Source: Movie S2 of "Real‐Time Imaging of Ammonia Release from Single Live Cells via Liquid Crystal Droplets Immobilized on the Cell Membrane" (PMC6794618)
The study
The authors make polymer microcapsules about 2-3 µm wide, filled with the liquid crystal E7 doped with a carboxylic acid (PBA), and use them as optical sensors for ammonia around living cultured cells. The capsules' outer layer carries amino groups.

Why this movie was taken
It is one of a pair showing droplets with cells in a microfluidic channel (100 µm high, 700 µm wide), at two stages of preparation. In the protocol, droplets (0.25 mg/mL) in culture medium plus PBS are injected, left for 10 min, then fresh solution is flowed through. This file is probably from the later stage. The view looks like transmitted light in grey, with no fluorescent marker. The cell type is not stated for this movie; the study used HUVEC, Caco-2, U87 and MCF-7. The text at the top is a screen-recorder watermark. A red scale bar is at lower right, length not stated. Frame interval and real time are not given.

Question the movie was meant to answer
Where are the droplets relative to the cells, and do they move or stay in place over the recording?

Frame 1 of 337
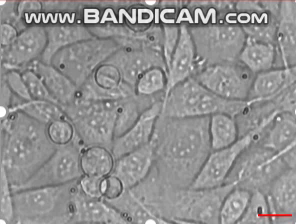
The system is a living, nearly confluent sheet of adherent cells sharing a microfluidic channel with micrometre-sized ammonia sensors. Cultured cells typically release ammonia as they break down glutamine and other amino acids. In the sensor, ammonia is expected to deprotonate the PBA at the E7 surface and so change how the liquid crystal aligns. A droplet reports only its immediate surroundings, so its position relative to a cell matters. The capsule's amino groups, if protonated, could attract it to the negatively charged cell surface, and the movie can test whether droplets stay put.

The cells look well attached: polygonal and spindle-shaped bodies meet along continuous borders, some with thin, bright processes, and many nuclei contain several bright spots, probably nucleoli. A few smooth spheres, far larger than the stated capsule size, overlap the sheet; these are probably rounded cells or large membrane blebs, and division, stress and poor attachment cannot be told apart here.

The small dark rings are most likely the droplets. They lie sparsely, mostly singly, over cell bodies and near borders, with a few in pairs and some beside a large sphere. One projected image cannot show whether they are bound, internalised or floating just above the cells.

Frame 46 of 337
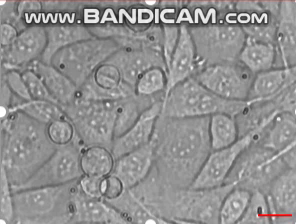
The droplets are holding their places on the cell sheet: each one, including the pair beside the largest sphere, keeps the same position relative to its neighbouring cell borders. A freely suspended 2-3 µm particle would normally jitter by Brownian motion within seconds and drift with any flow, so this stillness favours droplets that are held, probably stuck to the cell surface through their amino groups or already taken up.

The evidence is weak so far, because the cells are just as still. Their borders, processes and even small internal granules do not shift, and the spheres neither swell nor retract. The interval may therefore be too short, or the playback too static, to reveal slow movement. It gives no sign of active blebbing or of a cell dividing, but cannot rule out either on a longer timescale.

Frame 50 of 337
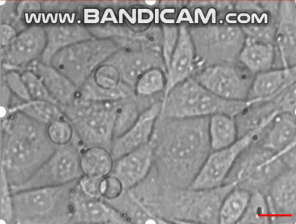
The droplets stay attached to their places on the cell sheet. Each keeps its distance to the nearest cell border, nucleus or large sphere, including the two touching the largest sphere. The slight displacement seen here is shared by cells and droplets, so it is a shift of the view, not migration or flow carrying the sensors. It adds little to the case for binding, because the interval is only four frames.

The droplets' rings look softer and darker inside, but this happens in droplets on several different cells at once while fine cell detail also loses sharpness. A small focus or video-quality change is therefore more likely than liquid-crystal reorientation in response to ammonia, and transmitted light without a stated polarisation setup cannot settle it. The cells and large spheres show no change in shape.

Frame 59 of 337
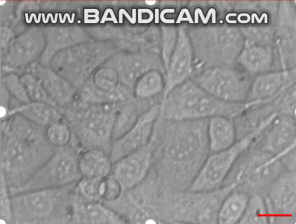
The droplets remain tied to the cells beneath them. The whole sheet shifts slightly, and each droplet that can still be followed, including those over cell bodies, along borders and against the largest sphere, moves by the same amount as the nearby nucleoli and membranes. None slides over a cell or is carried off by flow, which fits adhesion or uptake. The shared shift is a weak test, though, because liquid in a narrow channel would move with the chamber and carry even unattached droplets along.

Several droplets fade, some almost completely, while others stay distinct. Cell borders and nucleoli lose contrast too, so this is probably defocus or video compression rather than droplets detaching, dissolving or responding to ammonia. If focus is the cause, the uneven fading could mean that droplets sit at different heights on the cells, but these frames cannot show that. The cells and large spheres keep their shapes, with no sign of spreading, retraction or division.

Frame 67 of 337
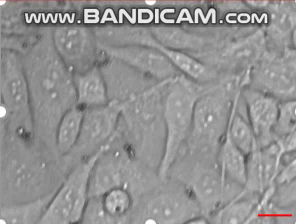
The recording now shows a different part of the culture, so these are other cells and droplets, not a rapid remodelling of the sheet. In the first area, droplets and cells kept their relative positions until the jump; whether those droplets stayed longer cannot be followed.

The new cells are also spread and in contact, with polygonal and spindle-shaped bodies and long thin processes. Only one conspicuous sphere is seen, probably a rounded cell, with a dark, droplet-like spot overlapping it. The likely droplets are more often clumped here, in dark groups at cell borders, where several cells meet and beside a thin process. Settling into the grooves between thicker cell bodies, sticking to one another or adhering to membrane could each produce this pattern. If they are droplets, those at borders would probably sense ammonia from more than one cell. A single view of this area cannot show whether they are anchored.

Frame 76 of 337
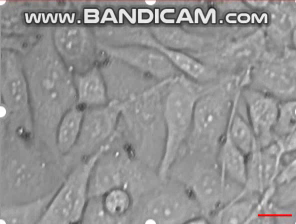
The likely droplets stay where they were in this second area, and neither they nor the cells visibly change. The clumps at the cell borders keep the same outline and internal arrangement, the dark spot at the junction of several cells does not move, and the spot overlapping the sphere stays at the same place near its edge.

Droplets merely resting in grooves between cells would be expected to jiggle against one another, so a fixed arrangement leans toward sticking to membrane or to each other. However, the bright granules inside the cells and the thin processes are equally still, although vesicles in living cells usually move within seconds. The nine frames therefore probably cover too little real time, or are close to a held image, so they cannot separate adhesion from simple settling. The sphere also gives no sign of blebbing, division or respreading.

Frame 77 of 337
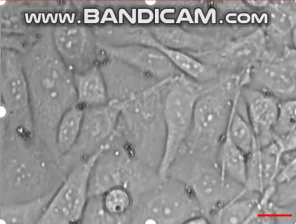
The droplets and cells have not moved; this frame mainly strengthens the identification of the sensors. Several dark spots now resolve into small round bodies with a dark rim and paler centre, including one at the border above the granular cell, and the clumps look like groups of similar units. That fits E7-filled capsules, whose oil-like core probably bends light more strongly than the surrounding medium. The spot overlapping the large sphere is also round and of similar size, so it is probably a droplet on, in or above that cell.

Nucleoli, granules and membranes sharpen in the same single-frame step, so this is a focus or video-refresh change, not liquid crystal responding to ammonia. It also weakens the earlier stillness argument: if compression had smoothed the preceding frames, small jiggling of droplets or vesicles could have been hidden. Anchoring in this area therefore remains unproven.

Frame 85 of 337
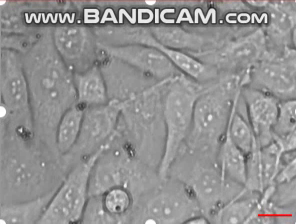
Neither the cells nor the sensors visibly changed over these eight frames. The droplet cluster where the granular cell meets its spindle-shaped neighbour, the single droplets along nearby borders and the one overlapping the rounded cell all keep their places, and the clusters keep their internal arrangement.

This is not a test of whether the droplets are held. The picture is almost unchanged down to the faintest cell detail, so it was hardly redrawn in this stretch, and neither a drifting sensor nor a moving vesicle would have been recorded. The stillness therefore says nothing for or against flow, and adhesion, uptake and simple settling remain unresolved. The rounded cell also shows no step toward division, blebbing or respreading, but would not be expected to in so short a stretch.

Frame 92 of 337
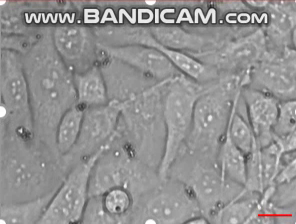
The cells and sensors again stayed in place over these seven frames. The droplet beside the thin process, the one on the border above the granular cell and the one overlapping the rounded cell neither slide nor roll. The granular cell's vesicle-like granules keep their pattern too, so this stillness adds almost nothing to the case for adhesion over a short or held recording.

The droplets' interiors are also steady. The one beside the thin process keeps a split, bright centre, the one above the granular cell a single pale centre, and the one on the neighbouring cell stays mostly dark. If this detail comes from the E7 core, no droplet visibly switched its alignment here. The differences between droplets could reflect their height relative to focus, their size, overlap of two droplets or liquid-crystal alignment. Without a known polarisation setup, they should not be read as differences in ammonia around the cells.

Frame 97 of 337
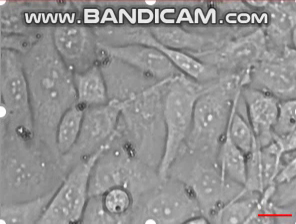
Neither the cells nor the sensors visibly changed over these five frames. The droplet against the thin process keeps its gap to that process and its split, bright centre, the one on the border above the granular cell keeps its single pale centre, and the one on the neighbouring cell stays dark. The droplet overlapping the rounded cell has not shifted relative to that cell's edge.

A thin process would be a sensitive place to see a cell pull on an attached droplet, because such extensions often bend or retract over minutes in cultured cells. Here the process stays straight and the granules in the nearby cell keep their pattern, so there was no cell movement for an attached droplet to follow. The interval is therefore consistent with a stable position beside the process, but does not show whether the droplet is bound to it, to the flat cell next to it, or simply resting there.

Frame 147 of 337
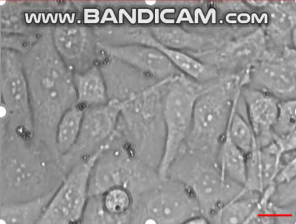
The cells and sensors still show no detectable movement, now over the longest unbroken stretch in this area, fifty frames. The droplet beside the thin process, the clump where the spindle-shaped cell meets its neighbours and the droplet overlapping the rounded cell all keep their places to within a small fraction of a droplet width. No new droplet settles and none leaves, so there is no sign of flow moving sensors here.

This stretch is a better test than the earlier ones, because it spans several updates of the picture. In the study's companion movie, taken before the droplets were immobilised, drifting droplets travel roughly half to one and a half droplet widths over a similar number of updates, while the nucleoli and granules of the cells beneath them stay put. The stillness of small granules here is therefore normal for this kind of recording and does not mean the image was held. The contrast favours droplets that are held on the cells, assuming both movies play at comparable speed and the liquid is not simply calmer here. Adhesion cannot be separated from uptake.

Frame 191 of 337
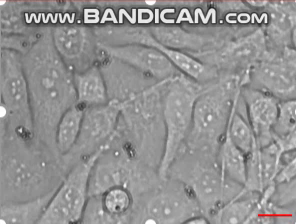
The cells and sensors again show no detectable change over these forty-four frames. The droplet beside the thin process keeps its gap and its split, bright centre, the one above the granular cell stays on its border, and the clumps neither loosen nor gain members. The rounded cell neither blebs nor respreads, and its overlapping droplet stays put.

The picture is refreshed several times in this stretch, so the droplets have now kept their places through many updates in this area. The still nucleoli and perinuclear granules do not undercut this. In the companion movie of droplets before immobilisation, similar granules look just as still while loose droplets drift across the cells, so granule movement is probably too small or too slow for this video to resolve. The case for held droplets is therefore modestly stronger, although a calmer liquid or a different playback speed could contribute. The movie still does not show whether they are held by membrane adhesion, wedging at borders or uptake.

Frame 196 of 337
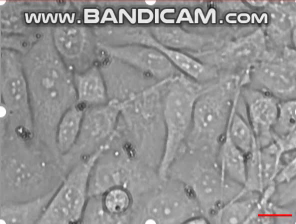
The cells and sensors did not visibly change over these five frames. The elongated droplet clump near the tip of the spindle-shaped cell keeps its shape and bright slit, the dark clump below the granular cell stays where the borders meet, and the cells' granules are equally still, so the interval adds no evidence about what holds the droplets.

The position of the elongated clump does qualify my earlier picture of clumps sitting mainly at cell borders: it lies over a broad, flat region with no obvious border beneath it. Settling into a groove therefore explains it poorly, and droplets sticking to one another, before or after landing, is a likelier cause of the clumping there. Spread cells often have margins too thin to see in transmitted light, though, so a hidden border cannot be excluded. If no border lies there, these sensors would mainly sample ammonia around one cell.

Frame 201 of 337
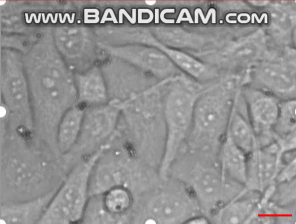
The sensors keep their places on the cells through a small shift of the whole view, early in this interval. Nucleoli, cell borders, the rounded cell and every droplet that can be followed move together by a fraction of a droplet width, then stay still. This is therefore movement of the stage or recording, not cell migration or flow.

The shift shows that the picture was updated, so droplet movement hidden by a held image should have appeared here as altered spacing. None did: the droplet beside the thin process keeps its gap and the clumps keep their outlines. This slightly favours held droplets, but the elapsed time is unknown and liquid would travel with the chamber.

The droplet beside the process loses its split, bright centre just as nucleoli and granules in nearby cells blur. Focus or compression explains both better than liquid crystal responding to ammonia, and shows that the interior detail I described earlier is a fragile guide to alignment.

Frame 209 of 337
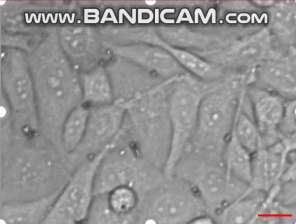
The sensors stay in place on the cell layer through a second, larger shift of the view, about two-thirds of a droplet width. It is complete within the first five frames, and everything is still afterward. The droplet beside the thin process, the pair near the lower process and the one overlapping the rounded cell all move with the neighbouring nucleoli and borders. This is therefore stage or recording movement, not cell migration or flow. The dark droplet over a cell at the edge of the area has passed largely out of view with its host cell; it has not detached.

The droplet beside the process regains only part of its split, bright centre, while its position on the cells is unchanged and nearby cell detail stays soft. Such small changes in the interior within a few frames fit focus or compression better than E7 realigning as local ammonia changes. The stable spacing is again compatible with adhesion, uptake or settling, because the liquid would share the stage's movement.

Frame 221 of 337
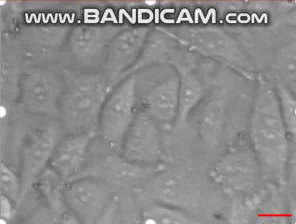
The recording leaves the second area and reaches a third part of the culture, so these are different cells and sensors; the earlier sheet did not remodel or lose its rounded cell within twelve frames. The change comes in two steps: midway the picture turns into a faint mixture, in which outlines of the second area, including its rounded cell, overlap traces of other cells, and the new area then replaces it. That is what a moving stage and an incompletely refreshed video would give, and it means the droplets of the second area can be followed only up to the first step.

The cells here are again well spread and in contact, with polygonal bodies, several bright nucleolus-like spots per nucleus and one long, beaded process running across the layer. One cell carries a crowd of bright granules at its margin, which could be vesicles, small blebs or debris.

The likely droplets are sparse and partly clumped. One clump sits where three cells meet, others lie at narrow junctions, and a few spots overlap cell bodies. Borders therefore recur as a common position, though not an exclusive one. Fine detail is still smeared after the jump, and a smudge left over from the mixed picture could be mistaken for a droplet, so identity is tentative and anchoring cannot be judged.

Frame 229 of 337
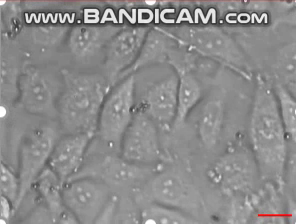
The sensors hold their places in this third cell layer, and their identity is now firmer. Most of the interval is unchanged; then, in one frame step, the spots at the narrow junctions and beside the elongated cell resolve into round bodies with dark rims, several with pale centres, as expected for E7-filled capsules. The clump where three cells meet separates into several such units. Nucleoli and granules sharpen at the same moment, so this is a video refresh, not droplets arriving or liquid crystal responding to ammonia.

Single droplets also overlie cell bodies, two of them near nucleoli, so sensing positions include cell surfaces as well as borders. One dark smudge over a cell, which I may have counted as a droplet, largely disappears and was probably a video remnant. The granular cell's marginal bodies now look round and bright, resembling vesicles or small blebs, though bright, out-of-focus droplets remain possible. A tiny shift shared with the cells says nothing about anchoring.

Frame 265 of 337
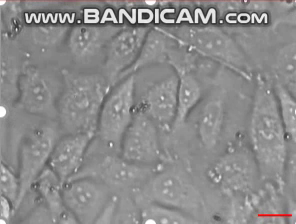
Most sensors stay fixed on this cell layer, but one elongated dark body near the edge of the view, over a flat cell region, moves back and forth. It first shifts by about a fifth of a droplet width while its long axis tilts, then returns and passes its starting point, ending about a quarter of a droplet width away. Nearby cell borders and nucleoli do not move with it, so a stage shift is excluded. It is probably two touching droplets, loosely attached or resting on the layer and rocking under Brownian motion; a steady local current would not reverse. Its outline blurs and sharpens along the way, so the distances are approximate.

This movement serves as an internal control: the recording is not simply a held image, and enough time passed for a loose particle to move. The stillness of the clump where three cells meet and of the droplets at narrow junctions then favours firmer holding, by membrane adhesion, wedging or uptake. The cells show no crawling, retraction or division, and the granular cell's marginal bodies keep their arrangement.

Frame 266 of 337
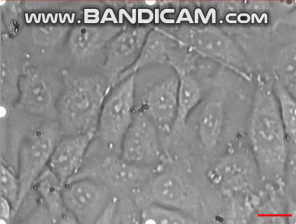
The droplets keep their sites on the cell layer, but nearly all of them change appearance together. Those at the narrow junctions and over the cells lose their bright centres or pale halos and become compact dark rings, in the same single step in which cell borders and nucleoli sharpen. E7 responding to ammonia would be expected to differ from site to site and not to sharpen the cells, so a change of focus, with a video refresh, is the likely cause. It also shows how strongly a droplet's look depends on its height relative to focus.

The clump where three cells meet now resolves into one droplet with a pale centre and, across a clear gap, a short chain of touching droplets, where the previous frame showed a grainy mass. The refocusing is enough to explain this, so it is no evidence that droplets in the clump separated or are loosely held.

The dark body over the flat region is the exception: it lands about a quarter of a droplet width further on, while the nearby cells do not share that shift. It therefore still looks loosely held, although defocus makes the exact step uncertain. The cells themselves show no real change of shape.

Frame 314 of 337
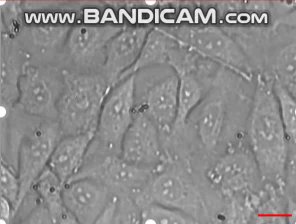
One small sensor group keeps moving while the rest hold their sites on the cells. The dark body over a flat cell region near the edge of the view, probably two touching droplets, creeps by roughly a third of a droplet width in several small steps, and its tilt rocks by about ten degrees, while nearby nucleoli and borders stay fixed. The steps are mostly in one direction here, but a loosely attached group rocking or turning under Brownian motion still fits best; slow local flow is less likely, since no other droplet follows.

The clump where three cells meet keeps its single droplet, gap and short chain throughout, now with the picture sharp enough to show small rearrangements. Holding therefore seems to vary from site to site, perhaps with how much capsule surface touches membrane or is wedged at a junction. The long beaded process and the granular cell show no retraction or rearrangement.

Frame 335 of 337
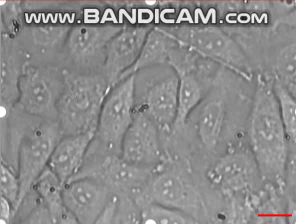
The sensors end the recording at their sites on the cell layer, and the cells show no crawling, retraction or division. At the meeting point of three cells, the single droplet, gap and short chain keep their arrangement, and the droplets at the narrow junctions keep their distance to nearby nucleoli.

The dark droplet group over the flat cell region, the only one seen to move, now shifts by at most about a tenth of a droplet width, close to what this video can resolve. Its earlier movement therefore did not continue as a steady creep, which argues further against flow and fits a group confined by a loose attachment, although a video artefact is still possible.

Over the movie, droplets lie singly or in small clumps, often at cell borders but also over cell bodies, and nearly all stay put for the time each area is watched. Probably most are held by the cells, but without depth or real time, surface adhesion, uptake and settling cannot be separated.

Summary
Living, spread cells share a channel with E7-filled, amino-coated capsules. Each capsule is expected to report ammonia only from its immediate surroundings, so its position relative to a cell decides what it samples. File order and the authors' captions make this the movie of droplets immobilised on cells. It visits three areas, frames 1-66, 67-214 and 221-337; frames 215-220 are a faint mixture of views. The jumps are changes of view, not remodelling.

In the first area the droplets are mostly single, over cell bodies and near borders, with some against large spheres. In the second they more often form clumps. In the third, single droplets and a few clumps lie at junctions and over cells. Within each area nearly all droplets keep their places relative to nucleoli and borders, including through shared view shifts (frames 196-209). One dark pair-like group in the third area rocks back and forth (frames 229-265), creeps on to 314, then nearly stops by 335.

The cells show no visible crawling, division or retraction. Droplet interiors changed together with the sharpness of the cells, most clearly when bright centres dimmed across the third area at frame 266, so no response to ammonia can be claimed.

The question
The movie answers this largely. Position in the plane is clear: droplets lie at cell borders and over cell bodies (frames 1, 147, 335). Nearly all stay in place while each area is watched: frames 77, 147 and 191 match in the second area to within about a tenth of a droplet width, and frames 266, 314 and 335 in the third. The exception is the dark group over a flat cell region, which ends a little under one droplet width from its place at frame 229.

The stillness is meaningful. In the companion movie, before immobilisation, many droplets drift across similar cells and paired droplets turn, while nucleoli and granules stay put. Here only one group moves over a comparable or larger number of picture updates. This favours droplets held by the cells, if playback speeds are comparable and the liquid is not simply calmer.

The movie does not show whether droplets are on, in or just above the cells, or what holds them. Elapsed time is unknown, the picture is redrawn only about every ten frames, and no droplet is followed between areas. Adhesion is plausible, but uptake and wedging remain open, and settling without binding is less likely but not excluded.

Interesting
1. Droplet mobility differs between sites. One group moved while the three-cell clump and single droplets nearby stayed. This could reflect how much capsule surface touches membrane. Confidence is moderate for the movement, which recurs over many updates, and low for the cause. Test: track droplets in uncompressed, timed video, with and without the amino groups, and add gentle flow.

2. Clumping differs between areas: mostly singles in the first, more clumps in the second, including one over a flat region without an obvious border (frame 147). Droplets may stick together before landing or gather on some cells. Confidence is moderate for the pattern and low for the cause. Test: count clump sizes in suspension and across many fields, with a membrane stain.

3. Large smooth spheres lie among the spread cells, several in the first area (frame 1) and one in the second. They may be dividing or stressed cells, or blebs. Confidence in their identity is low. Test: stain DNA, mitotic and death markers, and compare cultures with and without capsules.

